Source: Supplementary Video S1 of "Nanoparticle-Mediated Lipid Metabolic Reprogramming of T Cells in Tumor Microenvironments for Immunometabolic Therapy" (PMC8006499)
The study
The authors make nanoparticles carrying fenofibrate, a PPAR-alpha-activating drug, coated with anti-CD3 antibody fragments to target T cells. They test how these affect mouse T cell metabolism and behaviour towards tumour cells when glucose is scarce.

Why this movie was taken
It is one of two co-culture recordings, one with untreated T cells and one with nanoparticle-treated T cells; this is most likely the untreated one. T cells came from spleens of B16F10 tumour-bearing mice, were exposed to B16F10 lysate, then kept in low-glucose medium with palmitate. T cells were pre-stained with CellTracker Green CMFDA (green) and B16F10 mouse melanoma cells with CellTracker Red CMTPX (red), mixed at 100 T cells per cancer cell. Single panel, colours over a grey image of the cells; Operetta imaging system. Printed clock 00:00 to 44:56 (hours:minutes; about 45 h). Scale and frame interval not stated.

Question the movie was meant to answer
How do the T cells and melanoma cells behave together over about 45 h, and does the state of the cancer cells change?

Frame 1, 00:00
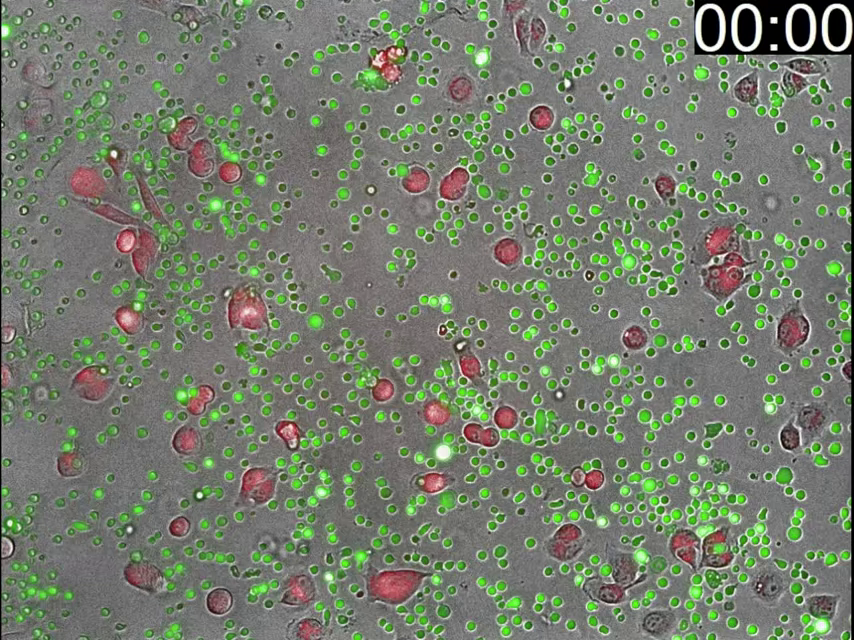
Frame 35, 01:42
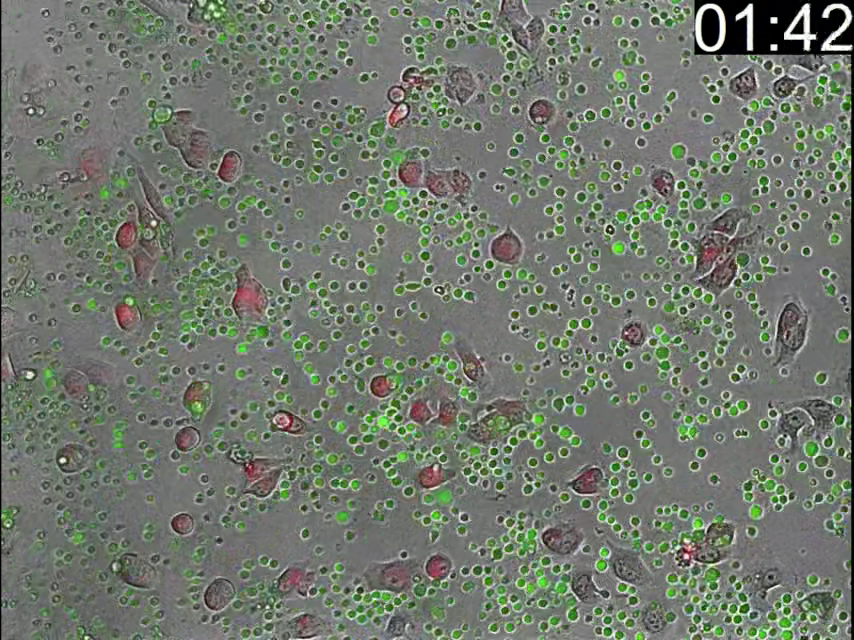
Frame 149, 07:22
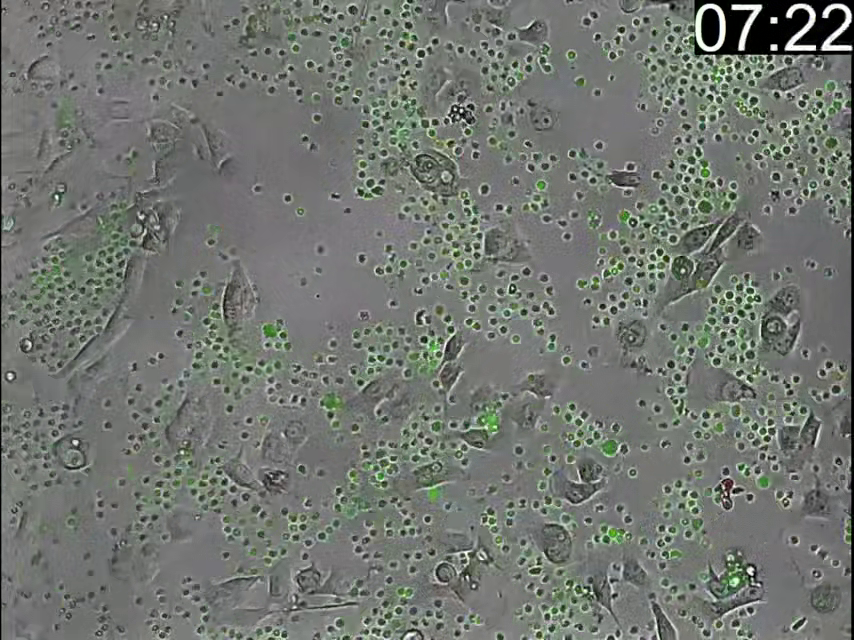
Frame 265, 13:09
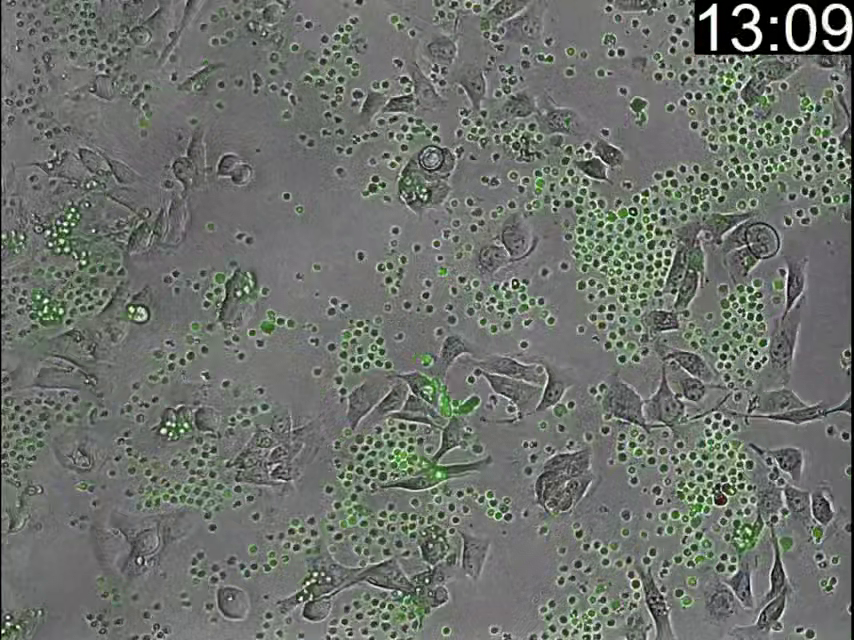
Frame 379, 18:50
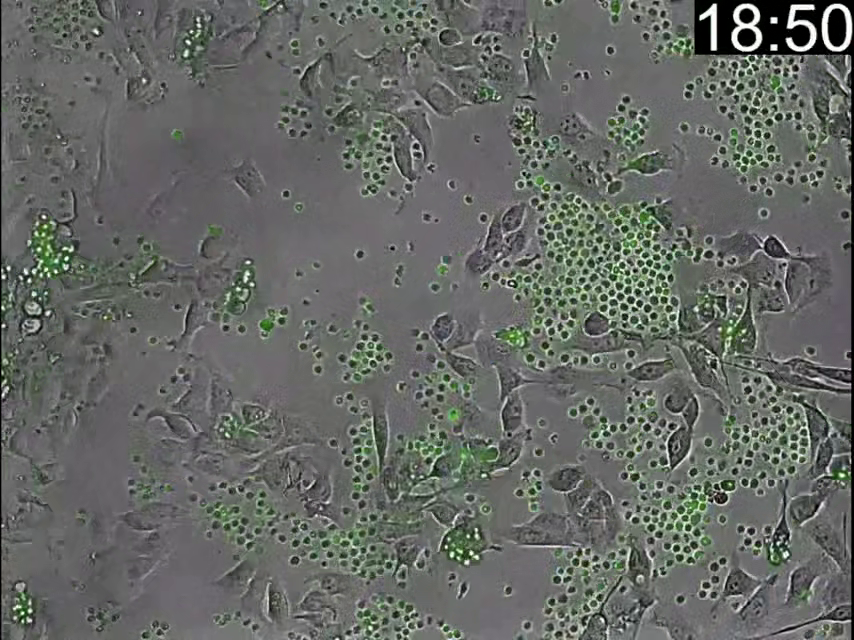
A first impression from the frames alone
Surviving CMTPX-labelled partner may become one of the first granule-rich cells. Seen: at 00:00 the pair is CMTPX-positive and one member has a CMFDA patch over it. One partner breaks into CMTPX-bright beads. The intact one carries CMFDA specks by 01:12-01:42 and lies beside CMTPX beads at 02:35-03:47. A cell at about the same place holds CMFDA-positive granules at 05:11-07:41. Inference: if this is one cell throughout, the eater is a melanoma cell rather than a contaminating splenic phagocyte, and it may have taken up both its dead neighbour and T cell material. This is the best available clue to eater identity because it falls before CMTPX fades. The sheets leave gaps of about an hour, so identity is not proven.

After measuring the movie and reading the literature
Green-granule cell is probably not the tumour cell
In the one cell cluster examined, the green-granule body beside a dying melanoma cell most likely came from a large green cell of the spleen preparation that lay next to it from the start, rather than from the surviving melanoma cell.

The first reader hoped one early tumour cluster would reveal who the granule-filled eaters are: a red melanoma cell that outlives its neighbour and then carries green granules. The limits come first. This is one event in one movie, no marker identifies the eater, the treated movie cannot be scored, and my bead counts did not confirm the change to a granular look, which therefore rests on eye.

The raw events are there. In frames 15-35 a red cell condenses and breaks into bright beads, and by frames 129-155 a green granular mass sits at the same place. Following the distinct exposures weakens the link between the two. The cluster holds at least three red bodies. The one bearing the green patch contracts around frames 45-55 and a red-green mass moves off, so it probably dies as well. The likely survivor is the flat lower right cell.

Beneath it, from the first frame, lies a large green cell, 231 pixels against a median of 61. It keeps its place to frame 119. In 18 of 18 scored exposures its green exceeds the highest value in the survivor's nucleus box, with boxes shifted by up to 5 pixels; at frames 107-127 the medians are 50-59 against 1-4. Against this, the survivor's box is mildly green at frames 27-73, 97 and 133, when bodies overlap. At frames 123-133 the green cell meets the debris and looks granular. By frames 245-293 the granular body stands apart from the melanoma bodies. The carrier here is thus most likely a labelled cell from the spleen preparation. Whether it is a macrophage, or a lymphoblast whose pieces stuck together, is untested.

The supposed advantage, that this precedes loss of red dye, largely fails: strongly red pixels fall from 29,229 to 984 by frame 77, and the survivor's red is near background from frame 27, with at most a trace at 107-117.

The result does not extend to all granule clusters. Of four traced in this movie, two start from a green body and two have no clear green source, so uptake by tumour cells elsewhere stays open.

The paper says untreated T cells did not attack, shows granular clusters in Fig. 7g without comment, and describes no sorting step in the passages read; Fig. S9 is a flow assay. Melanoma cells engulfing dead neighbours are already published, as is engulfment by cancer cells generally. CD11b or F4/80 staining would settle the identity.

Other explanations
1. The surviving melanoma cell ate its neighbour and T cell material (first reader). For: hours of contact with beads, red and green overlap at frames 47-55, mild green in its box at 27-73. Against: near-zero green at 107-127 beside a separate bright green cell (18 of 18), granular body later leaves. About 12%.
2. The large green cell is an activated lymphoblast that broke up, its pieces sticking to debris. For: sudden change by eye, no measured gain in beads. Against: compact unit for some 8 h more. About 25%.
3. The red-green overlap at 47-55 is one cell lying on another. For: single plane, the mass moves off soon after. Likely, but silent about later granules.
4. Compression artefact makes the granules. Against: bright-field beads coincide with green over many exposures. Below 5%, though exact hue placement is unreliable.
5. The green patch at 00:00 is a T cell inside a melanoma cell. For: halo-lined patch inside the upper right outline at frames 31-41. Against: at frame 9 the green covers most of the cell, as a cell on top would. Cannot tell.

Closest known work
PMC10453162 (opened in passages), the nearest to the first reader's claim: human primary melanoma cultures take up heat-killed cells of their own line, adherent lines 2.2-13.0%. Same: melanoma as non-professional phagocyte. Differs: fixed at 5 h, necrotic prey, no T cells. It cites Lugini 2006 on cannibalism of live lymphocytes by metastatic melanoma (title only, not opened).
PMC6695441 (opened in passages): 21 normal tissue lines phagocytose; states that cancer cells engulf other cancer cells or inflammatory cells.
PMC12491150 (abstract only): macrophages and dendritic cells take up apoptotic mouse splenocytes, the kind of event the favoured explanation would be.
Left as new: nothing in kind.

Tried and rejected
CMTPX as an identity label: survivor red medians -6 to 5 from frame 27, too weak to follow. Automatic blob tracking of the green cell: areas noisy (73-312 px to frame 119), so hand-placed centres with shifted boxes were used. Bead counts to measure the change to granular: no step, and no positive control; fixed-window scoring of 14 large green cells: cells drift out, not discriminating. S2 as control: not scorable. Rule that every granule cluster starts from a green cell: 2 of 4, rejected.

